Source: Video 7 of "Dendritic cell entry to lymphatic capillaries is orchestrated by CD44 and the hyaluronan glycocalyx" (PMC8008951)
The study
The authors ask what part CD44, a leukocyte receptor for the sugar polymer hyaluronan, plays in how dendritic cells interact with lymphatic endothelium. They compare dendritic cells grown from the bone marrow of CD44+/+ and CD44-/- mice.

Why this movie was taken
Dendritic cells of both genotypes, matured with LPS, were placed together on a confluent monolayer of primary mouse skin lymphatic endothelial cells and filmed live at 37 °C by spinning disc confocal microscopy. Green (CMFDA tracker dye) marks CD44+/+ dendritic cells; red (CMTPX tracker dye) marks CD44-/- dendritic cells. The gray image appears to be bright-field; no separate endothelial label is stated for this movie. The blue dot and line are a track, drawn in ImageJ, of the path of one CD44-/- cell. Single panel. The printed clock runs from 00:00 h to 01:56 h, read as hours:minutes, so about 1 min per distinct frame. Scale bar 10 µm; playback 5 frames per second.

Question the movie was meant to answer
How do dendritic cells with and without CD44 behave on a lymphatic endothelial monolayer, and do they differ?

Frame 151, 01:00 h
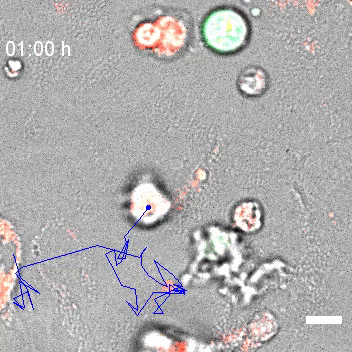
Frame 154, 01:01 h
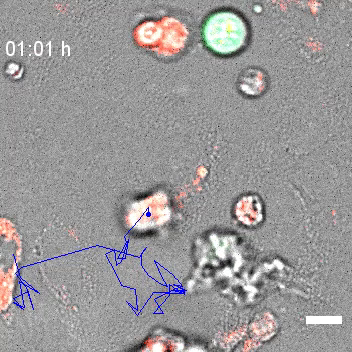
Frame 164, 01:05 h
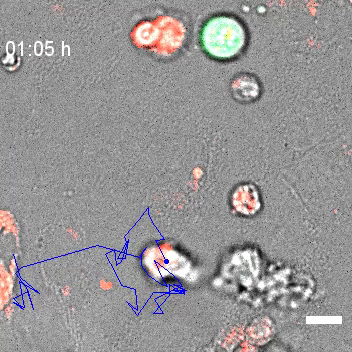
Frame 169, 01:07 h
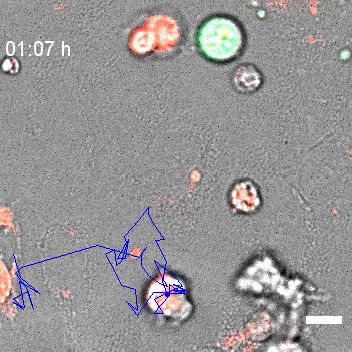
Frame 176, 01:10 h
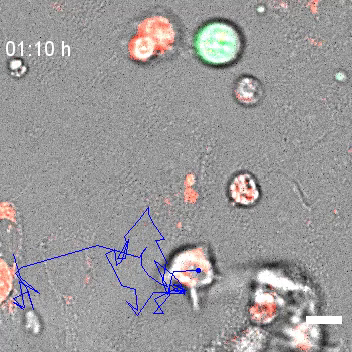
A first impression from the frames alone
The ruffling cell loses CMFDA and its overlapping CMTPX spots at about the same time, yet keeps remodelling. Seen: CMFDA is still clear at 00:59, weak at 01:00-01:01 and gone by 01:02, while the round CD44+/+ cell stays bright. The CMTPX spots over this body at 00:59 also seem absent from about 01:00; the notes stress only CMFDA. The bright-field background looks lighter at 01:00, so focus or illumination may have changed then. The outline continues to ruffle and move. Established: these trackers become cell-retained products that can be lost if the membrane is breached; fluorescein-type dyes also dim in acid. Inference: losing both dyes argues against CMFDA bleaching or acid quenching alone. It better fits lysis or leakage, a labelled body (a dying cell or corpse) leaving an unlabelled active cell, or that body leaving the optical section. If the active veils belong to an unlabelled cell, its CD44+/+ identity was never secure.

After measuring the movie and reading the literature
A crawling immune cell abruptly goes dark
One moving dendritic cell lost its green tracking dye signal, and a few overlapping red specks, within about three minutes, but the movie cannot show whether the dye leaked out, the labelled part left the imaged slice, or the moving cell was never the labelled one.

The test that would decide the cause, a depth stack or a permeability dye, is missing from this movie. What follows concerns one event in one cell.

A large dendritic cell on the lymphatic monolayer carries a compact green core and sweeps wide colourless veils around it. Around one hour its green signal disappears. I confirm this. Measured where bright-field white does not hide colour, green falls from 14,712 to 3,074, 1,448, 223 and 43 in images about a minute apart, then to zero, while the one round green reference cell holds its brightness. Overlapping red pixels go from 92 to 12 to none, but they had already fallen threefold, and much nearby red is debris on the monolayer. Simultaneous loss of two dyes is therefore weak evidence.

Simple artefacts do not explain it. The background brightens for one image and the reference recovers. Background sharpness is constant. The body that held the green remains, its texture tracked through the fade. Movement continues, and the colourless complex remodels for about half an hour before lifting away.

The cause is open. Lysis of the moving cell fits poorly: in macrophage pyroptosis, movement stops at permeabilisation and fluorophore leaves minutes later (PMC5682879). I narrowly favour the labelled part leaving the confocal slice, because the body loses bright-field sharpness as green fades. A recheck weakened this. I had counted five near-dark dips of the tracked red cell as a control; only one of five survives, several-fold and never to zero, the rest being window placement or saturation. The ruffling cell's dark halo also did not grow, and its green never returned. Real dye loss, from the cell or from a labelled dying body attached to it, is nearly as likely. Departure of a labelled body sideways is less likely, since none is seen leaving.

The first reader was right that the cell's CD44+/+ identity rests on the green core alone. The movie does not show that the veils belong to another cell.

Three other CMFDA movies contain abrupt dimming (24 flagged tracks, two checked by eye, one a clear in-place fade), but without bright-field they cannot show whether a dark cell goes on moving.

The passages read and Figures 4 and 5 do not report the event. Survivable pores are known in neutrophils; invoking them here is speculation. The modest lesson is that dye colour alone should not carry a cell's identity through time.

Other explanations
1. Real dye loss by membrane breach, of the cell or of an attached labelled body: about 33%. For: fade in place over about 3 min, same pattern, no return, reference steady; unchanged halo. Against, for the moving cell itself: in pyroptotic macrophages movement ceases at permeabilisation and fluorophore dissipates 4-5 min later (PMC5682879); here motion did not fall. A dying labelled body carried by an unlabelled active cell avoids that objection. Permeability itself is untested.

2. A labelled body physically separates from an unlabelled active cell: about 17%. For: green was always a compact patch with large colourless veils that changed side. Against: no green object is seen leaving, and the bright-field body that held the green stays. Thin veils of a labelled cell would look colourless too.

3. Bleaching, acid quenching or dilution as cause of the abrupt step: about 8%. It could explain the slow earlier decline. Against: three-minute kinetics, stable reference, red specks lost too, though few pixels.

4. Illumination, saturation or display alone: about 4%. Brightening lasts one image, saturated pixels were excluded and the reference recovers. Saturation did hide colour in the tracked cell, but the ruffling body was only 5-19% saturated when dark, frames 154-166.

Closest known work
Nearest opened: PMC5682879 (passages): single mouse macrophages in pyroptosis. Same: minute-scale loss of cytosolic fluorescence. Differs: defined trigger, and movement stops before dye loss. Left as new: at most one uncontrolled event in which label vanishes while motion continues, cause unknown.

PMC10681899 (passages opened): E-selectin causes transient, non-lethal gasdermin D pores in neutrophils. Differs: neutrophils, dye entry and protein release, no loss of a CMFDA label.

PMC8748731 (passages opened): gasdermin pores open and close over tens of seconds. Differs: optogenetic cell-line system.

PMC3691166 (search abstract only): CellTracker-labelled tumour targets, death read with propidium iodide.

PMC8008951 (source, passages opened): does not mention the event. Searches found no report of a dendritic cell losing CMFDA on endothelium while still moving; they match titles and abstracts only.

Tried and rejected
Whole-field focus shift: rejected. Illumination jump as sole cause: rejected. Saturation hiding the ruffling cell's colour: rejected by using unsaturated pixels. Sideways departure of a green body: none seen. Motion stopping at dye loss: not seen.

My own claim that the tracked red cell repeatedly goes nearly dark: withdrawn. It rested on narrow windows and saturated pixels; 1 of 5 dips holds.

Discarded measurements: the automatic mask in a check from frame 156 on (it jumped to a neighbour); the fixed-window 'smallred' and core counts; misplaced dot positions; poor dot fits in a check. A check returned nothing and was rerun as a check.

